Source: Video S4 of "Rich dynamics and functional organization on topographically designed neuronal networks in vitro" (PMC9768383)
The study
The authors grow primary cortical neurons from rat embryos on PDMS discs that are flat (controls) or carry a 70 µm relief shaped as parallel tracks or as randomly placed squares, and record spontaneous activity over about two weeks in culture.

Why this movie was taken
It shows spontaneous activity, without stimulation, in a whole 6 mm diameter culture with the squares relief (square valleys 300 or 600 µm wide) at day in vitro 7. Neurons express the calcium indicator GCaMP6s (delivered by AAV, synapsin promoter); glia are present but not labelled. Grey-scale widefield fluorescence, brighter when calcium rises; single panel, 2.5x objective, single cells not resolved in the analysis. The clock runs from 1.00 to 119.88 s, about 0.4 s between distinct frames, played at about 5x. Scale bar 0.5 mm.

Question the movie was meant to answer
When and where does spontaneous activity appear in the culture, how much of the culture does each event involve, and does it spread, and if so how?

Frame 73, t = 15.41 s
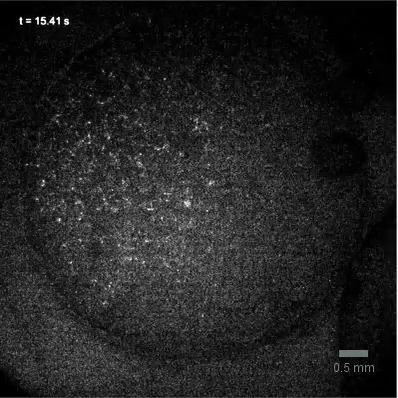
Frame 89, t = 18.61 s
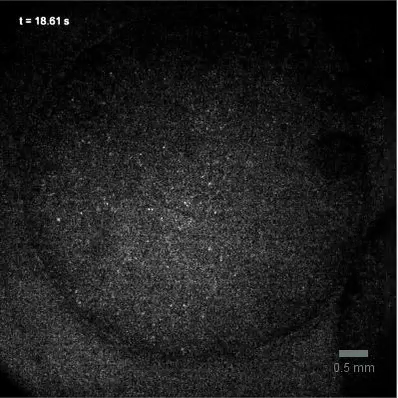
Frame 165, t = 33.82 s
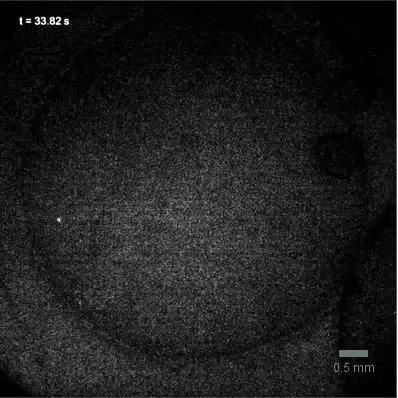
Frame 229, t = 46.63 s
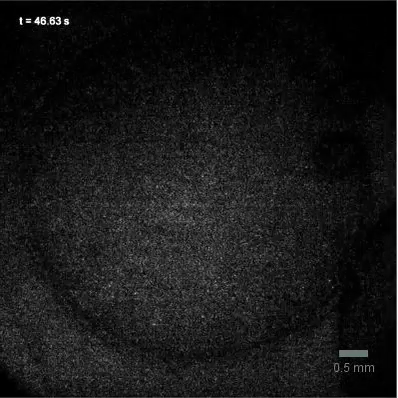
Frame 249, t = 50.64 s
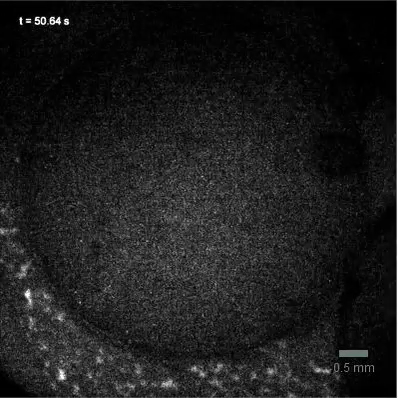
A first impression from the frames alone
The same starting corner gives three different outcomes: a large upper-left burst, a lower-disc burst into the right, or a failed cascade. Seen: activity starts in this corner at 13.5 s and ignites the left, top and centre. At 93.4 s many of the same first cells fire, but the front keeps to the lower disc, spares the top and enters the lower right. At 105.6 s it stays local and fades. The upper left had fired about 27 s before the 93.4 s start and the lower right had rested more than 50 s. Inference: recent use of each territory, through synaptic depression or slow after-hyperpolarisation, may route a burst from a fixed origin. The number of first cells or input strength could also differ.

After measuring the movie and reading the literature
One starting corner, three different burst outcomes
In one dish of young neurons the same small corner started activity three times, in a similar order, but once it lit the upper left, once it crept along the bottom into the right, and once it died out; why the route differed could not be settled.

This week-old cortical culture on a squares relief behaves as at least two large territories that fired in separate bursts: lower right at 8, 42 and 97 s, upper left at 15 and 68 s. A patch at the lower-left margin can lead into either. The first reader reported that it started activity three times with three outcomes; all three events are confirmed.

The same spot led at 13.4, 93.3 and 105.5 s. The first and third starts shared 11 of their first 12 active spots (chance 1.5), with rank correlation 0.93; the second shared 6 of 12 with each. Reach differed: 190 of 228 upper spots at 14 s; 7 upper but 69 of 112 lower-right spots at 94 s; none upper and 3 lower right at 106 s. Fading does not explain this.

Why the outcomes differed is not settled. The tests that could show a history effect in this movie are underpowered and negative: permuting event order gives p=0.42 and 0.27. At 106 s the upper left had rested 38 s and still stayed silent, so rest of the destination is not sufficient. The best hint is that 14 s and 106 s launched equally for about 0.8 s and then split, which puts the difference beyond the corner; the corner and lower path had fired 10 s before the failure. The 94 s launch was slower and smaller than at 14 s, so launch strength may explain why it missed the upper left, although it outreached the equally ordered 106 s launch.

The tracks dish has more events. In its 20 min movie, 71 events, a territory was more often recruited after longer rest (mean AUC 0.68, shuffle p=0.001; 8 of 11 pairs p<0.05 uncorrected), and this held across thresholds. But rest of the source predicted almost as well (0.65), and the difference between destination and source did not (0.53, p=0.28). A spot-level test was negative. Longer silence thus goes with wider bursts; that recent use steers direction is not shown. This is one dish, of another pattern and age, sampled every 2 s.

The paper shows diverse burst regions and start points and modules, and its simulations include synaptic depression; I found no link between reach and recent firing. Growth of responses with prior silence is known in cortical cultures (PMC3240185), and fatigue of start zones and routes has been proposed (PMC6554329). This is a clear new example of a known kind, with mechanism untested.

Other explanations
1. Launch strength or exact starting subset (25%). For: 94 s ignited more slowly than 14 s (4, 10, 12, 16 against 8, 15, 23, 47 ROIs), with 15 against 28 corner ROIs and lower amplitude, and missed the upper left. Against: 14 s and 106 s were matched for about 0.8 s but ended differently; the weaker 94 s start outreached 106 s.
2. Chance success or failure at weak links, without memory (20%). For: order permutation in the squares movie does not reject it, and anatomy shows valley islands joined to the top by few processes (DIV 14). Against: rest effect in the tracks dish.
3. Hidden co-starters, such as lower-rim cells or the surrounding culture, which fired just before the 51 s and 106 s events. Not excluded; minor.
4. Bleaching, display scaling, noise (<2%). Against: lower-right amplitude fell only 16%; upper signal near quiet level.

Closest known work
Nearest: PMC3240185 (opened): in cortical cultures evoked response length grows and saturates with prior silence, explained by depression and recovery. Same principle for a whole network; here it is reach across territories of a relief-patterned dish.
PMC6554329 (opened, passages): alternating start zones set propagation patterns; fatigue of a zone and its route is proposed to let others take over. Differs: there the origin mainly sets the route, here one origin gave three reaches.
PMC9768383 (opened; source): burst variety and start maps, no same-origin or history analysis found.
PMC2098868 (opened, passages): retinal-wave model where recent input sets refractoriness and wave borders.
PMC4256014 (abstract only): shifting retinal-wave boundaries from slow after-hyperpolarisation.
Left as new: one documented set of three same-origin events with different reach, and the rest-reach relation in one tracks dish.

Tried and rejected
Fixed-baseline sector traces: dominated by early background, replaced by local-contrast ROIs. Bleaching as cause: rejected. History effect in the squares movie by order permutation: not significant. Spot-level rest test in mmc6: negative, possibly blurred by double-counted events (rest under 8 s gave 86% recruitment). Territory-level test: positive with order shuffle and positive control. Destination-specific (routing) version: negative. Destination rest as a sufficient rule: rejected by the 51 s and 106 s events. Not possible here: stimulation at fixed input, longer squares recording, flat control.

